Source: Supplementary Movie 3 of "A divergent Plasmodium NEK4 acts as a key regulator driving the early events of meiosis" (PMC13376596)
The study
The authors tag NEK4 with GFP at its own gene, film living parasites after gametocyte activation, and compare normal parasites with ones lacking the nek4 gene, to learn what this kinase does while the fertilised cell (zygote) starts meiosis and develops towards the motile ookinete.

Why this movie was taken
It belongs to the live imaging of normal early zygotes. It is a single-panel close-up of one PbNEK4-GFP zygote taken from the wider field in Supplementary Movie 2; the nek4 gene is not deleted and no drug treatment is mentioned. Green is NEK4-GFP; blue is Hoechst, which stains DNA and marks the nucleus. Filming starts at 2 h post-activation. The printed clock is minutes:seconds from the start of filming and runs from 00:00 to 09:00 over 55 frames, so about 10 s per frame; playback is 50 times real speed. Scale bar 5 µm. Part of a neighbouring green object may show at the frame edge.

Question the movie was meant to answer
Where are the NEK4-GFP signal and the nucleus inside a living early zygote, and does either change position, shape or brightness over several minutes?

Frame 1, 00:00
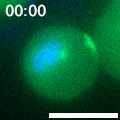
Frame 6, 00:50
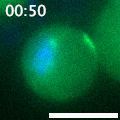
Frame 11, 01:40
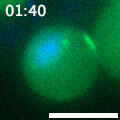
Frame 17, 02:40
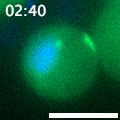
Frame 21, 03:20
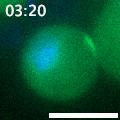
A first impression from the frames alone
Native NEK4 occupies two separate sites whose spacing is not fixed. Seen: besides the diffuse pool, NEK4 sits in a cortical streak about 1.5 µm long and in a smaller focus at the nuclear margin. Their projected separation ranges from about 1.7 to 4 µm, and no visible filament joins them. The cortical site is present while the cell is still round. Inference: one kinase may serve both a nuclear organising centre and an emerging apical pole, linking meiosis with polarity. The changing distance suggests the two are not yet mechanically coupled. Neither structure is identified by a marker.

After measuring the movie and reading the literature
Kinase sits at two sites that move apart
In one round, newly fertilised malaria parasite, the kinase NEK4 sits both at a nearly still patch on the cell edge and at a dot that travels with the nucleus, so the gap between the two changes from minute to minute; the paper already shows and names both sites.

A malaria zygote at 2 h is still a sphere, yet it already carries two marked places. NEK4-GFP shows both: a streak at the cortex and a smaller dot at the edge of the nucleus. The first reader saw this correctly. The streak is about 1.4 µm long and present in 55 of 55 frames; the dot is credible in 45. It survives removal of Hoechst bleed-through.

This movie cannot test coupling between the two: it has no filament marker, no depth and no identity marker. What it shows is spacing, in one cell. That runs from 1.67 to 3.65 µm while the streak stays still to about 0.06 µm, and reaches 4.0 µm after a late shift. Turning of the cell about the streak's axis is a poor explanation: the dot's position along that axis changes by about 1.7 µm, and the largest 3D spacing at frame 14 (2.79 µm) is below the projected spacing at frame 37. That bound assumes a spherical cell and a streak at its equator; in the worst case the margin is thin. The last minute is less clean. At frames 47-50 the streak moves 1.3 µm in the same sense as the nucleus, as a rolling cell would, about when the neighbour leaves focus.

In Movie 2, 3 of 4 reliably tracked cells, this one included, change their nucleus-to-streak distance by more than 0.7 µm; cell B changes by only 0.27 µm. In Movie 5 the EB1 focus swings around the one cell shown, past fixed cortical patches, by eye.

The explanation is the paper's own. The dot is the nuclear microtubule-organising centre, the streak the apical polar complex, and the nucleus migrates with the former beneath the latter. Fig. 2a shows this very cell with both sites arrowed, and the text uses the still streak to exclude rotation. The reader's caution that no marker identifies the sites holds for this movie, not for the paper.

The inference that the sites are not mechanically coupled is not supported. In fixed cells the paper reports a microtubule directed from the organising centre toward the apical complex, and others that appear to connect to it. Varying distance excludes only a rigid tether. Reviewers asked which microtubules drive the motion; it was left for later.

A crescent preceding outgrowth was known from ISP1. What remains new is one cell's distance trace. Supplementary Figs 3a and 4 were read as legends only. By eye, the 04:00 and 08:00 panels of Fig. 2a look exchanged.

Verdict: real, already in the source paper; low interest.

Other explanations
1. Whole-cell rotation makes the spacing appear to change. For: streak and nucleus shift together in frames 47-50; depth is not measured. Against, for frames 1-47: streak still to 0.06 µm and axial coordinate changed by about 1.7 µm. Likelihood 0.05 for the main effect; about 0.5 that a roll adds to the last minute.
2. The focus is Hoechst bleed-through. For: Hoechst is shown with green. Against: the focus lies at the edge of the Hoechst area and remains after subtraction. Likelihood 0.02.
3. The streak belongs to the neighbour or is a contact effect. For: it first faces the neighbour. Against: it persists after the neighbour leaves focus, and similar streaks face free medium in other cells. Likelihood 0.02.
4. The two sites have no link at all at this moment (first reader). Not tested by this movie; the paper's microtubule images make it less likely. Likelihood about 0.25.

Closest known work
Nearest, opened: PMC13376596 (source): same cell, same two sites, same conclusion. Left as new: only the numerical distance trace in one cell.
PMC12776498 (its preprint, opened): the same statements.
PMC3828762 (ISP1/ISP3, opened): a peripheral crescent marks apical polarity in the zygote before the protrusion; different protein; no nuclear focus or spacing found in the passages read.
PMC7255598 (RAB11A, opened): zygotes that stay round still place the apical complex; ISP1 is polarised early; no NEK4 or nuclear movement found in the passages read.
PMC9719560 (APR2 at the ookinete apical polar ring; abstract opening only, not opened): microtubule anchoring at the apical ring.

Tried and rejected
Separation of 4.35 µm (4.51 at factor 0.6): the detector chose noise on the far side of the nucleus at frame 24.
First cell centre for the masks was about 8 px too low; refitted and repeated, same range.
Frame-to-frame coupling of streak and focus: correlations 0.13 and -0.31 over 28 pairs, no usable signal; this is not evidence for absence of a link.
Streak brightness against separation: r = -0.24, not pursued. Streak and focus brightness rise together (r = 0.62), which shared focus could explain.
Steady drift of the nucleus away from the apical site: cell A and the main cell end farther away, B and E do not, and the EB1 focus swings around the cell.
Cells C and D of Movie 2: streak not tracked reliably.

